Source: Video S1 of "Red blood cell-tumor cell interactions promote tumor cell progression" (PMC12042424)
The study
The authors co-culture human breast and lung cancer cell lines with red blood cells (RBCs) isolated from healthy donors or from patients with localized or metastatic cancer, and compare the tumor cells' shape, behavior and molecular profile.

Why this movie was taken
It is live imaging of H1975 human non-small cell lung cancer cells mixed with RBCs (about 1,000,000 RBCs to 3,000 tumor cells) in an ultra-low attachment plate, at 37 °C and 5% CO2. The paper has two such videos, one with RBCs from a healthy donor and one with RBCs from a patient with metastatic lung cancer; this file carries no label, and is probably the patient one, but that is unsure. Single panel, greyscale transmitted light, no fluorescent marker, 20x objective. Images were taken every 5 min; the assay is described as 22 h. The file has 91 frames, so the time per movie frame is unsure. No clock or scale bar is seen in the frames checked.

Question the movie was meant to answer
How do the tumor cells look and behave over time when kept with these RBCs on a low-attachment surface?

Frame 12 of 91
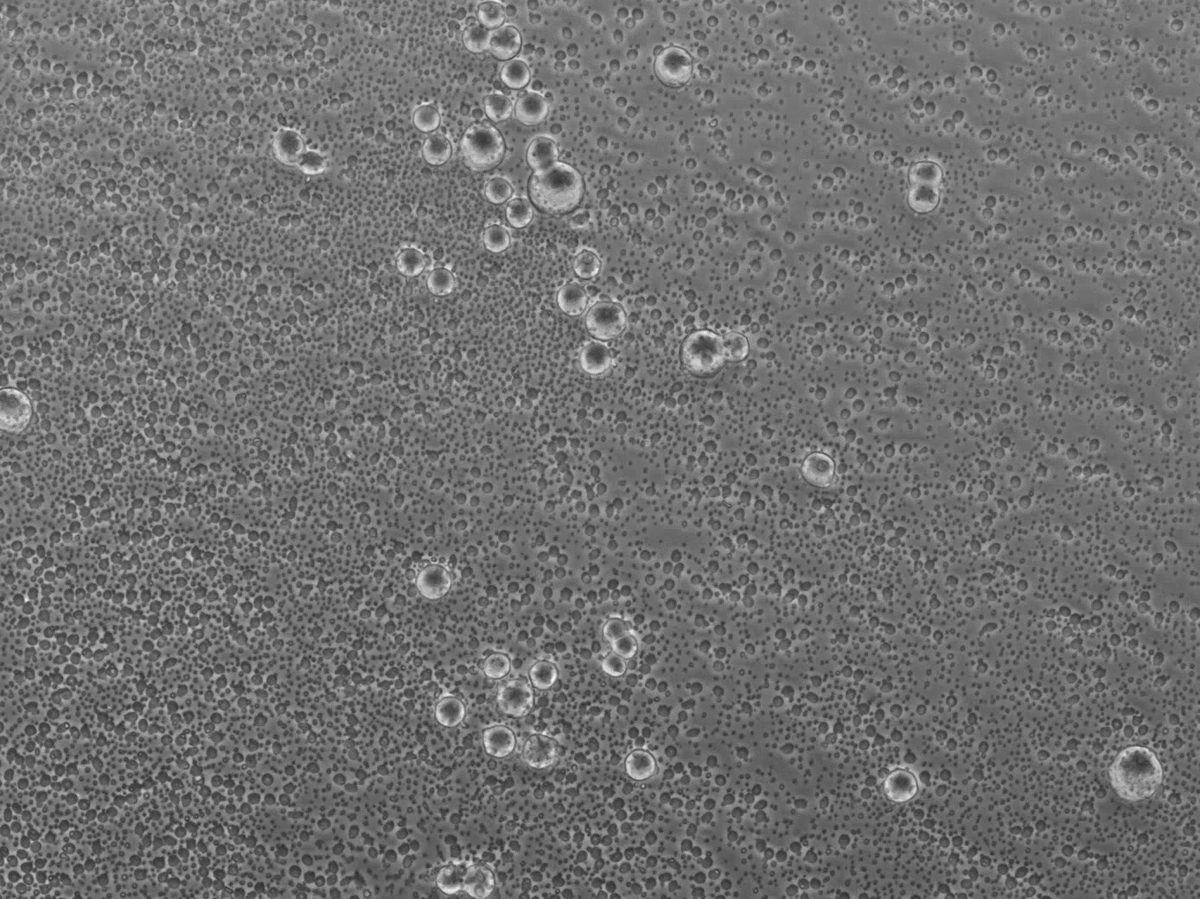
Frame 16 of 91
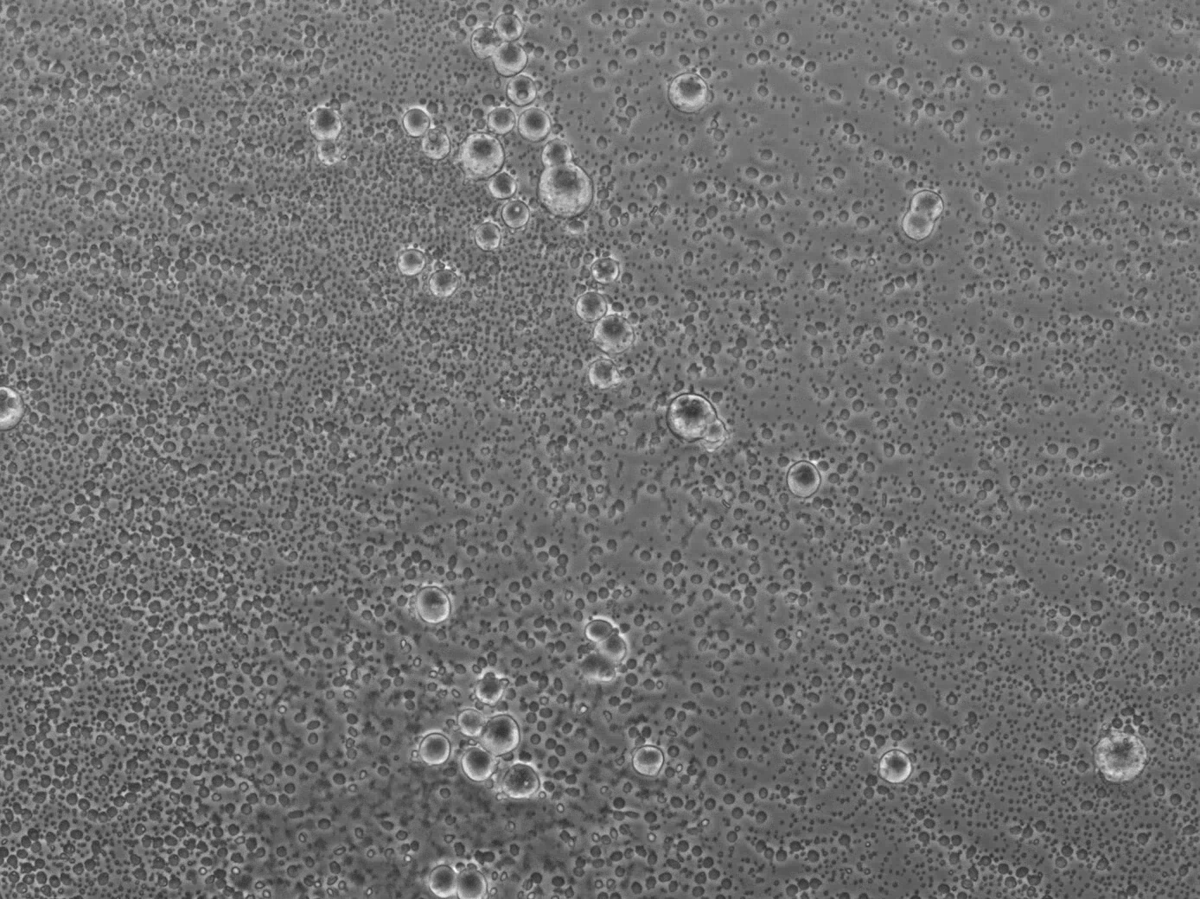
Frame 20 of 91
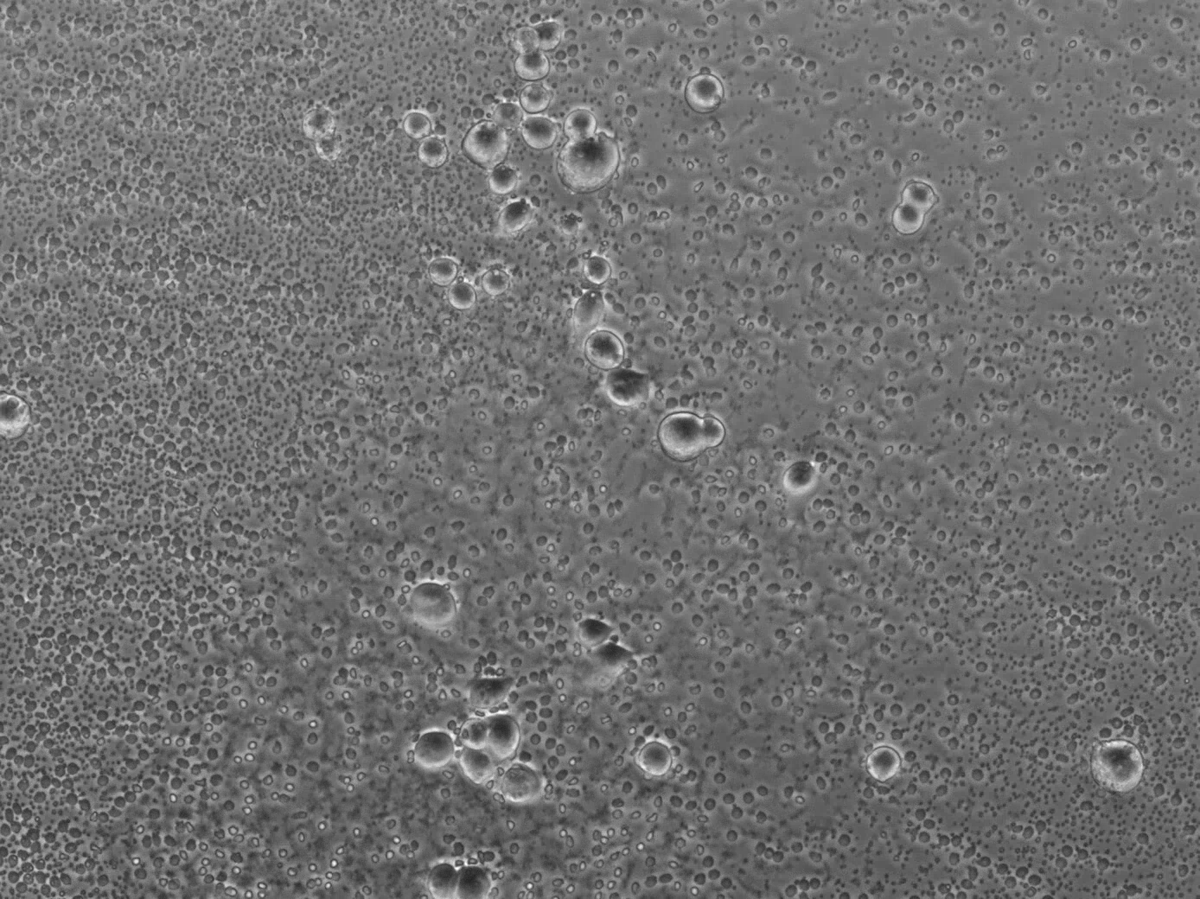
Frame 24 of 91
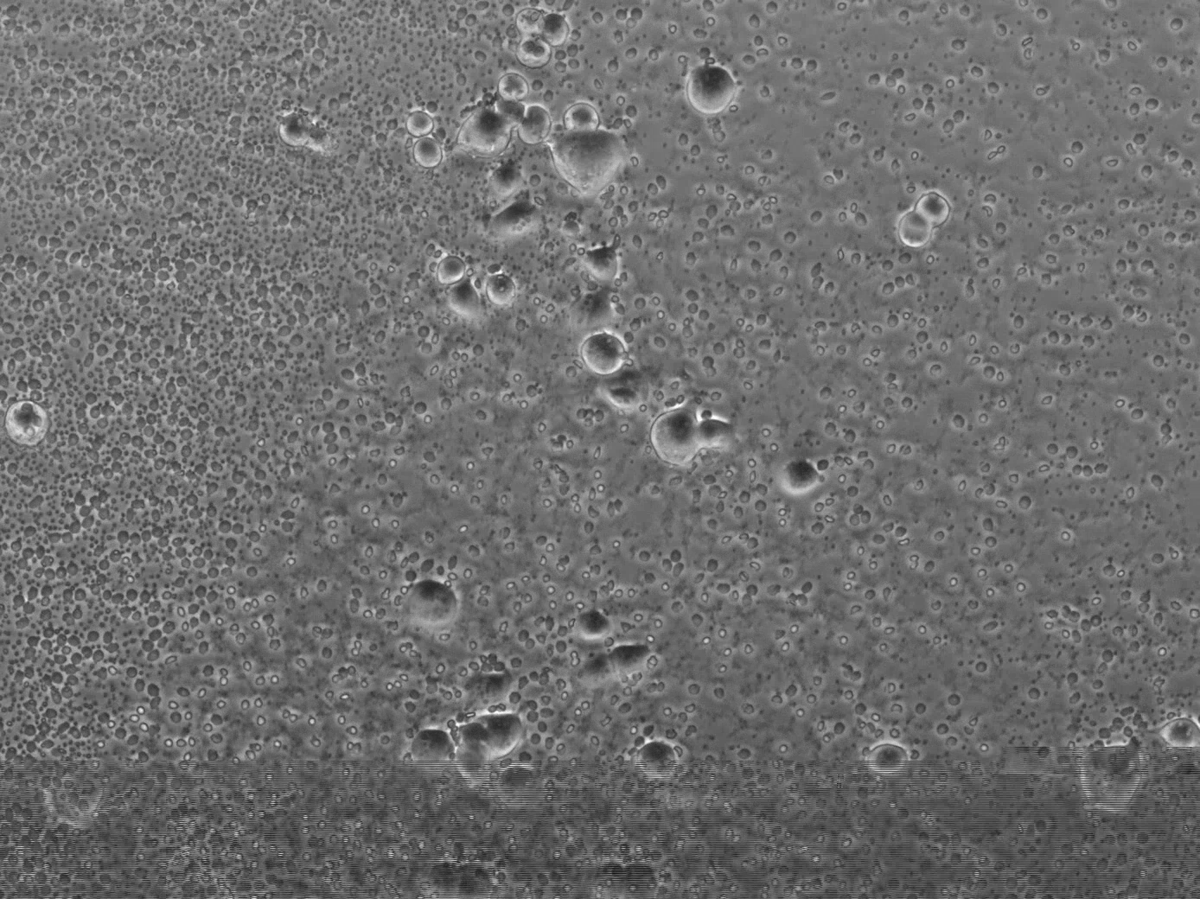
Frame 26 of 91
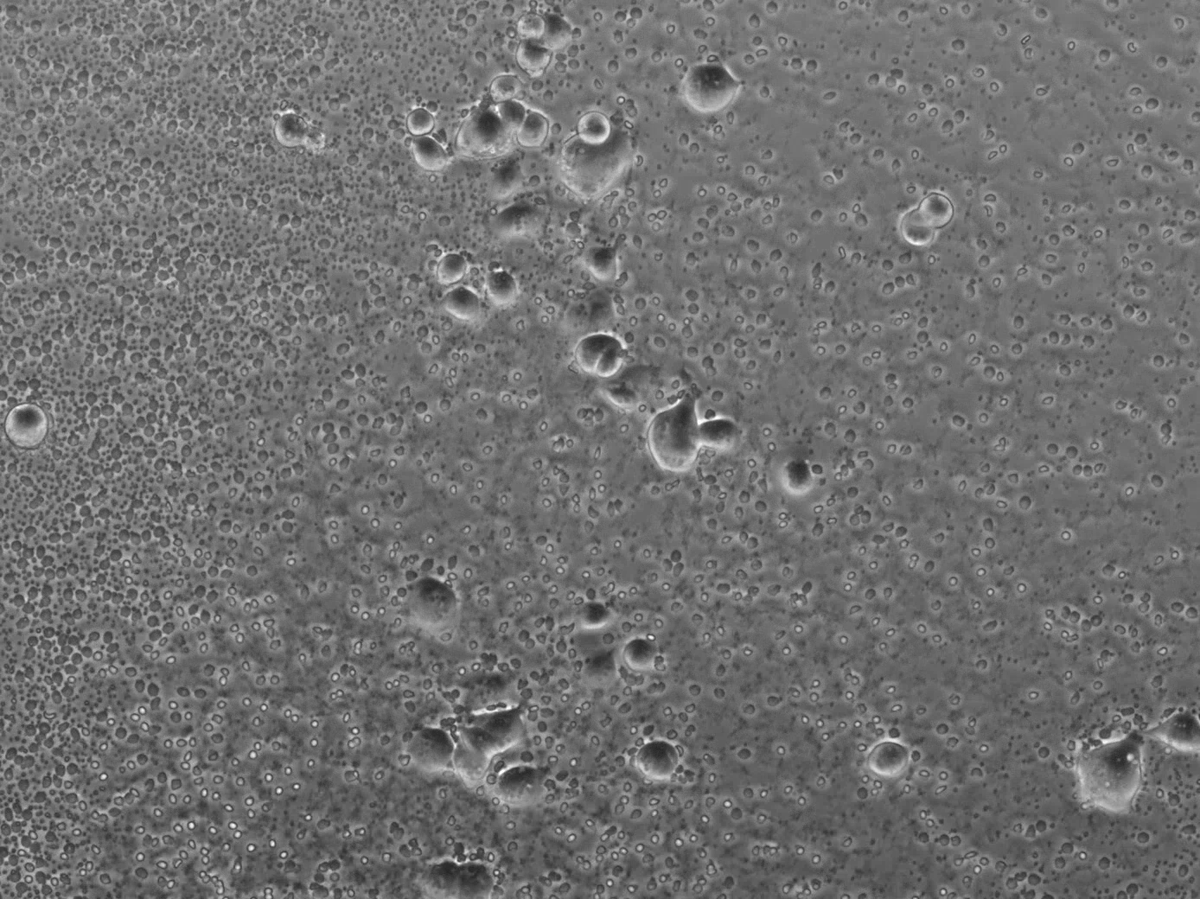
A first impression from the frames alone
A moving front converts loose dots into a mottled carpet, and tumor cells spread in its wake. Frames: the dots lose sharp outlines first near the lower edge, then progressively upward. The triplet's lowest member flattens by frame 16, chain cells by about 20, and upper groups by about 24, while unreached cells stay round. Established knowledge: activated platelets and fibrin offer integrin ligands, and thrombin generation can propagate as a front. Inference: a self-spreading coagulation-like reaction turns a non-adhesive plate adhesive, so the trigger for attachment may be a plasma or platelet reaction rather than red cell contact itself. A travelling front fits an amplified process better than simple settling.

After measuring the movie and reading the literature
A spreading carpet change precedes tumor-cell flattening
In one patient-blood movie, a dense layer of tiny particles, far sparser in the one healthy-donor movie, freezes and blurs progressively from the lower edge, and 32 of 33 scored tumor cells changed shape no more than one frame before this change or after it, although its local timing does not by itself predict when each cell flattens.

First, what is missing. No label shows what the dots are, no blocker or platelet-free control exists, scoring of cells was not blind, and there is one movie per condition. The test of local cause came out weak: given height in the field, front arrival barely predicts a cell's timing (partial correlation 0.13). An automatic tracker found no correlation, though it tracked poorly.

What is seen is still clear. Between the tumor cells lie red cells about 10-12 px wide and a dense population of much smaller dots. From frame 12-13 near the lower edge, dots stop moving and lose their outlines, leaving a granular mat and bright, ringed red cells. Arrest of motion and loss of countable dots map the same progression (331 blocks, rho 0.81). In the clearest areas it moves upward or rightward at 65-97 px per frame. It is not one clean wave: a single origin explains 40% of timing, parts of the upper right arrest early, and the crowded upper left hardly converts. Focus change is unlikely, because sharp and converted areas share a frame.

Of 33 scored tumor cells, 32 changed shape no more than one frame before local arrival or after it, by a median of five frames and up to 18. The giant lower-right cell deforms at frame 21, just as nearby dots blur. So the conversion looks permissive rather than a precise trigger.

Fig. 1E identifies the sister movie as healthy donor and ours as metastatic patient. The donor file is one series shown twice. Red cells freeze there too, later and nearly everywhere at once (median frame 39), and no population of spread cells forms. But only a handful of tumor cells are in view, and one at the lower left late on looks deformed, so this is a thin control. Small-dot counts are about ten times lower.

Platelets are the best guess for the dots, at about 50% for a platelet or fibrin foothold. The cited isolation uses one spin; that paper lists CD41 and CD61 among patient-differing proteins, but also measured only 0.053% platelets. Arrival does not follow dot density (rho -0.07). Fibrin fronts are known in recalcified plasma, but here neither fibrin nor self-amplification is shown.

The observation stands. The mechanism is a possible confound for this pair of movies, not a refutation of the paper's multi-donor result.

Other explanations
1. Gradual settling, passive adhesion or decaying convection, ordered by well geometry (0.25). For: red-cell arrest also occurs in the donor movie (frames 31/39/49; both versions agree, rho 0.86) with a weak lower-edge-first trend (rho with y about -0.25); here, blocks with more large objects arrest earlier (rho -0.38). Against: donor gradient is weak (plane R2 0.04-0.07) and no dot-to-mat change is seen there.
2. Red-cell contact or patient red-cell factors drive attachment on an intrinsic clock and the mat is a bystander (0.2). For: the authors find a group difference over many donors; cells at the same front time change up to 11 frames apart. Against: red cells touch tumor cells from the start, yet shape change waits for conversion in 32 of 33 cells.
3. Tumor cells secrete matrix or start the conversion, e.g. by tissue factor (may combine with the lead). For: it starts near the lower group. Against: the dense upper group converts late and the cell-poor upper right partly early.
4. Focus or tilt artefact (0.03). Against: see artefacts above.
5. Dots are red-cell fragments, vesicles, debris or microbes, not platelets (0.2). For: glycerol-frozen red cells were used in some experiments. Against: rather uniform size and synchronous blurring; no visible overgrowth.
These are not mutually exclusive.

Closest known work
PMC5501595 (opened, passages), nearest: a fibrin clot front spreads from immobilized tissue factor in recalcified plasma. Same: a travelling conversion. Different: plasma, no red-cell layer or tumor cells.
PMC9713370 (opened, passages): the cited red-cell method; 0.053% platelets, yet CD41/CD61 among patient-differing proteins. No live imaging.
PMC8085416, PMC8322323, PMC10433913, PMC5664072 (not opened, search text only): platelet-tumor interaction is well known in general.
Left as new: the order seen in one movie, dot-carpet conversion across a 'red cell' co-culture followed by tumor-cell flattening on a low-attachment plate.

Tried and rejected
Automatic ring tracking gave no correlation with the front (rho 0.05) and was rejected because tracks followed rim fragments and lost drifting cells; a first detector run returned nothing. Single-origin front: moderate fit only. Distance-linear versus diffusion-like timing not separable (r 0.63 vs 0.57), so 'amplified wave' is untested. Dependence on small-dot density: none. A kymograph script failed. Donor file as 194 time points: rejected, because of a hard cut at 97/98 and a constant 97-frame match.

